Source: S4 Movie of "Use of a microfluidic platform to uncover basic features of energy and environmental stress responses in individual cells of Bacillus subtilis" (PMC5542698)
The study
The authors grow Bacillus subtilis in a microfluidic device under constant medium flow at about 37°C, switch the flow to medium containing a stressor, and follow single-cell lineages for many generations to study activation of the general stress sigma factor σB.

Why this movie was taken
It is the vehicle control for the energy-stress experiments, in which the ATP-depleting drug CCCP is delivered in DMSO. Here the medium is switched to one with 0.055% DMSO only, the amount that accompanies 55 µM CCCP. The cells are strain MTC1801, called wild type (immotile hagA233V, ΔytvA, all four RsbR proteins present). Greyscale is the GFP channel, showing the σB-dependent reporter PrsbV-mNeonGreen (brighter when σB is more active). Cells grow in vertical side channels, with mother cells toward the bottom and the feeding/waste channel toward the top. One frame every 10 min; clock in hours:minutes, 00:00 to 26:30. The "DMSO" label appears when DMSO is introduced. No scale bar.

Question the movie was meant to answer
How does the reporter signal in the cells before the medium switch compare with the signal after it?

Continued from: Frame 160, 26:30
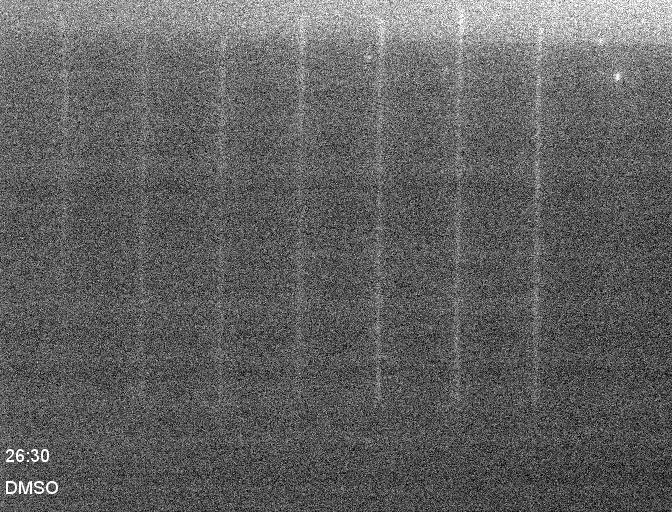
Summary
*Bacillus subtilis* keeps σB off when RsbW, using ATP, phosphorylates RsbV and holds σB. Dephosphorylated RsbV frees σB, which transcribes its own operon from PrsbV. Here PrsbV drives mNeonGreen, so brightness reflects synthesis set against dilution by growth; this circuitry is known from other work.

From 00:00, seven cell files showed only a faint glow. The fourth file's mother cell then produced the clearest pulse: it brightened from 03:10, its lineage's total reporter rose until about 04:00, and growth with a doubling time of about 20 min diluted and removed it by 05:40. The sixth file's mother cell brightened almost as strongly at 04:30 but vanished by 04:50 without spreading, and a weak seventh-file pulse travelled from near the closed end at 06:10 to the exit by about 07:10.

After the DMSO label appeared at 07:20, the files showed no large or lasting shared rise through 26:30. Cells nearest the closed end of four files brightened by about 45% at 09:00–09:30, then returned to baseline. Otherwise single lineages pulsed weakly, including the fifth file at 09:40–10:20, the third at 12:20–13:40, the seventh at 14:20–16:00, the second at 15:40–17:00 and the fourth at 18:10–18:40. Most of these stretches moved outward with doubling times of about 20–25 min, as before the switch, so growth continued. RsbW probably kept enough ATP to restrain σB throughout.

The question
The reporter looks much the same before and after the switch: faint, near the noise, with weak brightening in single lineages. Averaged over the files, the signal after the switch is about 96% of the signal before it, and the slow late dimming is shared by fixed debris, so it comes from the imaging. Compare 00:00 with 08:10, 17:40, 22:50 and 26:30. In the first 50 min of DMSO every file stays within about 15% of its earlier level, whereas in the companion 55 µM CCCP movie all eight files are about threefold brighter by the same time. The strongest pulse, at 03:10–04:10, precedes DMSO.

The movie clearly answers whether 0.055% DMSO strongly activates σB: it does not. It answers only partly whether DMSO slightly alters weak pulsing. About three lineage events can be picked out in 7 h 20 min before the switch and about ten in 19 h 10 min after it, a similar rate, but seven noisy files could hide a modest change. The brief closed-end brightening at 09:00–09:30 could be chance, partly illumination, or a slight delayed effect.

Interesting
1. The fourth file's mother cell pulsed without any change of medium, then its lineage kept growing. Chance loss of RsbW control, amplified by σB's operon, could explain this. I am fairly confident in the pulse but not its cause. Repeating the experiment in *rsbP*, *rsbU* and double mutants would test which branch starts it.

2. Some bright cells did not pass their glow on. The sixth file's bright mother (04:30) and a bright daughter (08:10) lost their signal within 10–20 min, faster than growth could dilute it, and at 16:20 the file's closed end was briefly empty after its cells had brightened. These may be dying cells rather than reversible σB pulses, or cells that moved. My confidence is moderate that they differ from the fourth-file pulse and low about why. Phase-contrast images with a dead-cell dye would separate lysis from σB shut-off.

3. The faint glow survived many generations, so it must be renewed. It could be basal PrsbV transcription, which would keep the operon primed, or autofluorescence. Renewal is likely; its source is unknown. Reporter-free and Δ*sigB* reporter strains under identical imaging would separate autofluorescence, σB-independent expression and σB-dependent output.

